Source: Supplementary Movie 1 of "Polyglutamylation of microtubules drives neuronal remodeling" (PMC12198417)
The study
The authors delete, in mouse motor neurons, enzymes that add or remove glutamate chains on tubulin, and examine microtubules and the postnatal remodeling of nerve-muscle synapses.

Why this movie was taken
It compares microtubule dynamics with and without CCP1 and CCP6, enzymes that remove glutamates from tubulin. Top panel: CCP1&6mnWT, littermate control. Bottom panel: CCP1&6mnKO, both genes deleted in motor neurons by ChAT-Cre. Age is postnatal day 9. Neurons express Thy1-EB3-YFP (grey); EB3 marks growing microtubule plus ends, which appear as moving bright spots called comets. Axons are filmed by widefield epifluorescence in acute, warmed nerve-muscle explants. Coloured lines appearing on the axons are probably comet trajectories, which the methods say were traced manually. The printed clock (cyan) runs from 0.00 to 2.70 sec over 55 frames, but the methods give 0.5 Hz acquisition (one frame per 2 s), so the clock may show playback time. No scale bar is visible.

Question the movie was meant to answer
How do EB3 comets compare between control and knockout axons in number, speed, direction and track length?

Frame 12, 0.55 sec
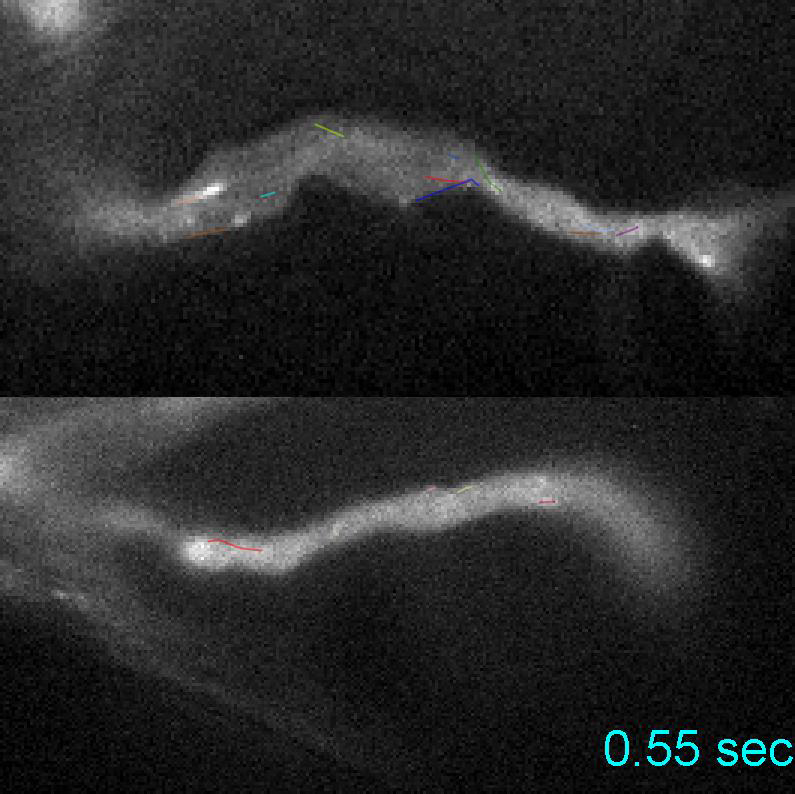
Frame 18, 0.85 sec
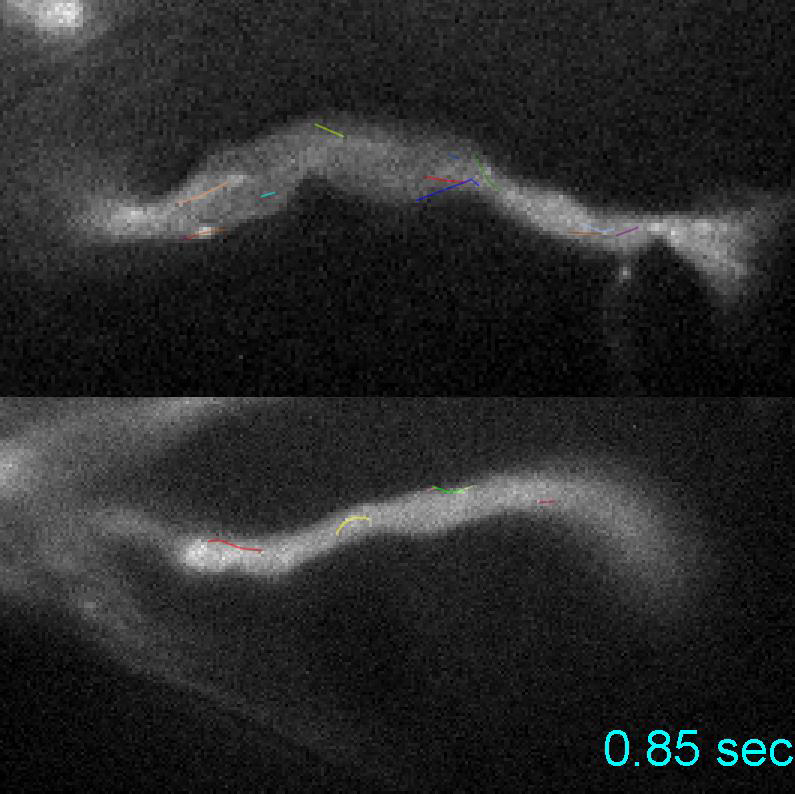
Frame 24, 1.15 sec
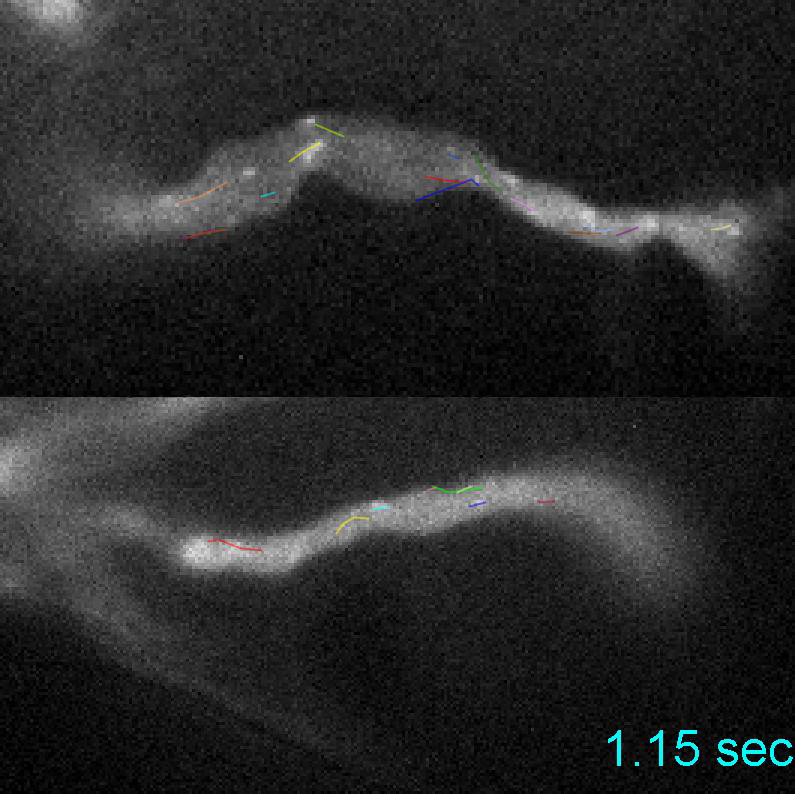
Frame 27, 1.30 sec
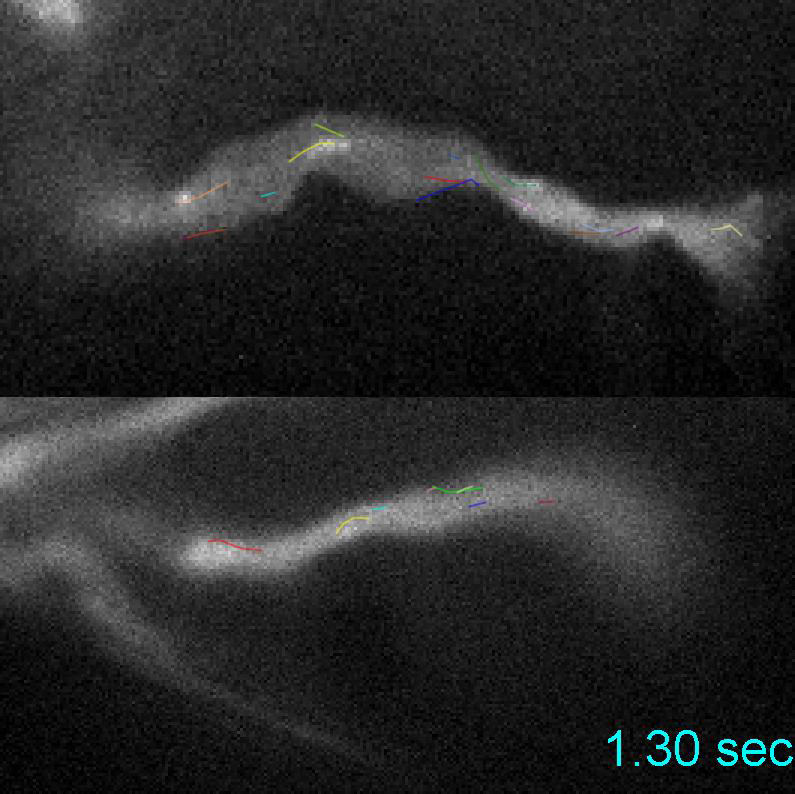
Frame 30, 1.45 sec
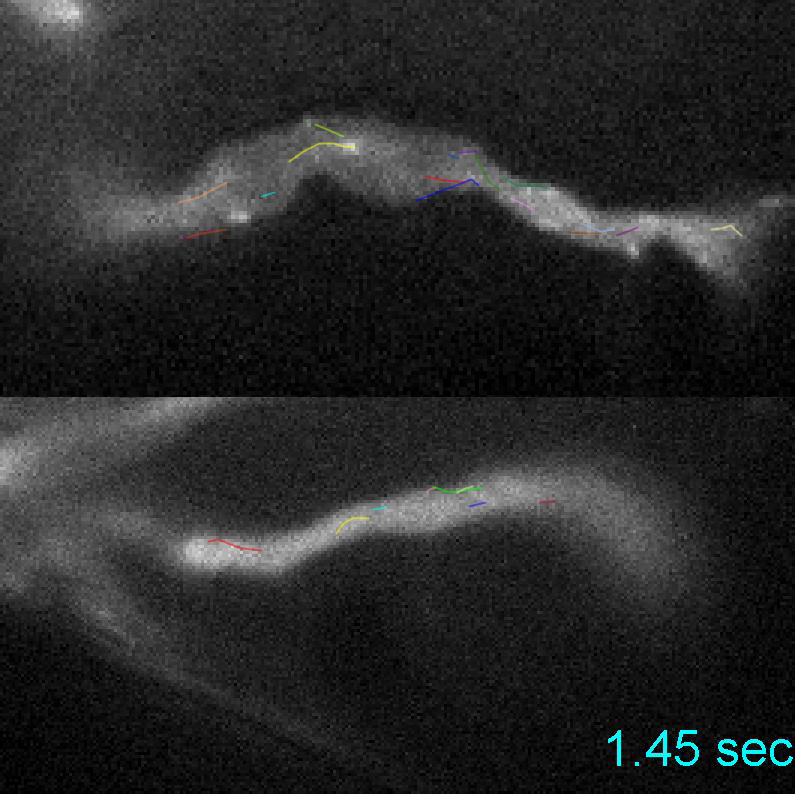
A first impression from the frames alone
EB3 spot in the side process travels toward the parent axon. Seen: a small EB3 spot appears in the faint process around frames 14-16, moves closer to the parent axon through frame 19, and is lost near the junction by frames 21-22. It is untraced and runs into the axon rather than out along the process. Known: in an ordinary outgoing axon branch most plus ends point away from the parent axon. Inference: the process may hold a reversed microtubule, may be an input or neighbouring axon joining or crossing here, or may be a branch with mixed polarity, which would matter for branches being pruned at this age. A vesicle-like EB3-YFP aggregate carried back, or a tilted process sweeping through focus, could look the same.

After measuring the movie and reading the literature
One microtubule tip moves toward main axon
In one thin side process of one young mouse motor axon, a single growing microtubule tip moved toward the main axon, and the film cannot show whether the process is an arriving nerve fibre (ordinary) or a side branch with a backward-pointing microtubule (an uncommon but known minority).

Growing microtubule ends in motor axons normally point toward the terminal. The first reader saw an EB3 spot in a faint side process of the control axon moving toward the parent axon and asked whether the process holds a reversed microtubule.

The test that would answer this, tracing the process to its origin, cannot be run on one widefield movie. What can be counted is 1 clear spot in 1 process, moving inward, with none moving outward.

The spot is real. It appears at frame 15, peaks at frame 18 and is last measured at frame 19. It moves about 24 px toward the axon against drift of less than 2 px. Its peaks of 24-68 exceed the highest of 15 elsewhere. Its speed, 5.6-5.9 px per frame, matches comets in the main axon (median 5.3-6.7 by strict tracking; 3.8 by a permissive one). A second focus pass in frames 38-43 shows no such spot, which argues against a tilted structure sweeping through focus. I infer a true comet at about 85%. Against a fuller claim, it vanishes as the field shifts and blurs, so arrival in the axon is not shown, and no trace was drawn on it. A second spot rises from the mouth in frames 29-33 but was never seen in the process. Synthetic comets as bright as this one were found in 41 of 41 windows, and dim, blurred ones in 31 or only 4 of 41. A bright outward comet was therefore not missed, but dim ones may have been.

The meaning of the direction is open. In the main axon 32 of 34 strict tracks run right, so right is probably distal, and the process meets the axon just before that flared end. If it is a second input, the comet points the normal way; thin losing axons run beside thick winners at this age (Fig. 9a; Fig. 6m). If it is a branch of this axon, as its trumpet-shaped mouth and a similar process in Supp. Fig. 10 allow, the comet belongs to the retrograde minority, plotted at about 8% in all genotypes (Supp. Fig. 3). I put these at 45% and 35%. Neither needs a new mechanism.

The paper reports pooled orientation; the passages and figures read do not describe this process. Zebrafish sensory axons show 4-6% retrograde comets, some starting in terminal branches (PMC5397401). The group's earlier papers could not be reached. The knockout panel has no comparable process. A polarity change in pruning branches stays possible at about 4%, untested.

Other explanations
1. A branch of this axon with one microtubule growing back toward the parent (about 35%). For: the continuous-looking mouth, the similar process in Supp. Fig. 10, and about 8% retrograde comets plotted in every genotype. Against: it needs the minority class, and n = 1.
2. EB3-YFP aggregate or vesicle (about 8%). For: bright against a very dim process. Against: fast organelle transport, near 1 µm/s (established knowledge), would be several-fold faster than comets (0.11 µm/s control mean by eye); deleted frames could only make the apparent speed too high. A slow aggregate is not excluded.
3. Focus sweep of a tilted bright structure (about 7%). For: brightness and sharpness change during the travel. Against: a second focus pass (frames 38-43, width 30-41 px) shows no spot there (peaks at most 10.9); the steps keep one direction while process width stays at 32-35 px.
4. Lateral drift (under 2%): about 0.4 px in y and 1.8 px in x over frames 15-19, against 24 px of travel.
5. Noise (under 1%).
6. A polarity disorder special to branches being pruned (about 4%, contained within rival 1). Nothing here tests it.

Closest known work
Nearest opened: PMC12198417 (source; passages, figures, supplements). Same preparation, with about 8% retrograde comets plotted. It differs in giving no branch-resolved direction.

PMC5397401 (opened by passages): zebrafish sensory axons in vivo with EB3-GFP. Retrograde comets are 4% in peripheral and 6% in central wild-type axons, with equal speed and distance to anterograde ones; in wild-type terminal branches 50% of retrograde comets start within 10 µm of the growth cone. Loss of Calsyntenin-1 increases them, mostly near growth cones and branch points. Same: occasional tips growing back along branches. Differs: fish sensory axons during outgrowth, not mouse motor axons during pruning.

PMC12876149: search opening only, not opened; EB3 orientation in cultured adult neurons.

Left as new: only a single inward comet in one thin process at a P9 motor axon. The group's earlier spastin-pruning and Thy1-EB3 papers (source refs 21, 41) were not found, are unread, and may already hold branch-level orientation data.

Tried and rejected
- Linking the spot to the comet at (644,222) in frames 22-28: rejected. It needs about 16 px/frame, and a faint spot already sits there at frame 20.
- Counting the mouth event of frames 29-33 as a repeat: rejected; not seen inside the process, and it merges with another comet by frame 36.
- First automatic direction census (58 right, 17 left): about 40 detections per frame, so many false links. Replaced by stricter thresholds with a straightness test; both are reported.
- My earlier statement that absence of outward comets says little: narrowed after the injection test, since bright ones would have been found in all 41 windows.
- Knockout panel as a comparison: no matching thin process.
- Conversion to µm/s: no scale bar, deleted frames, unreliable clock.
- Matching the movie axon to Supp. Fig. 10a: shape differs.
- First drift script failed on a library argument; rerun.

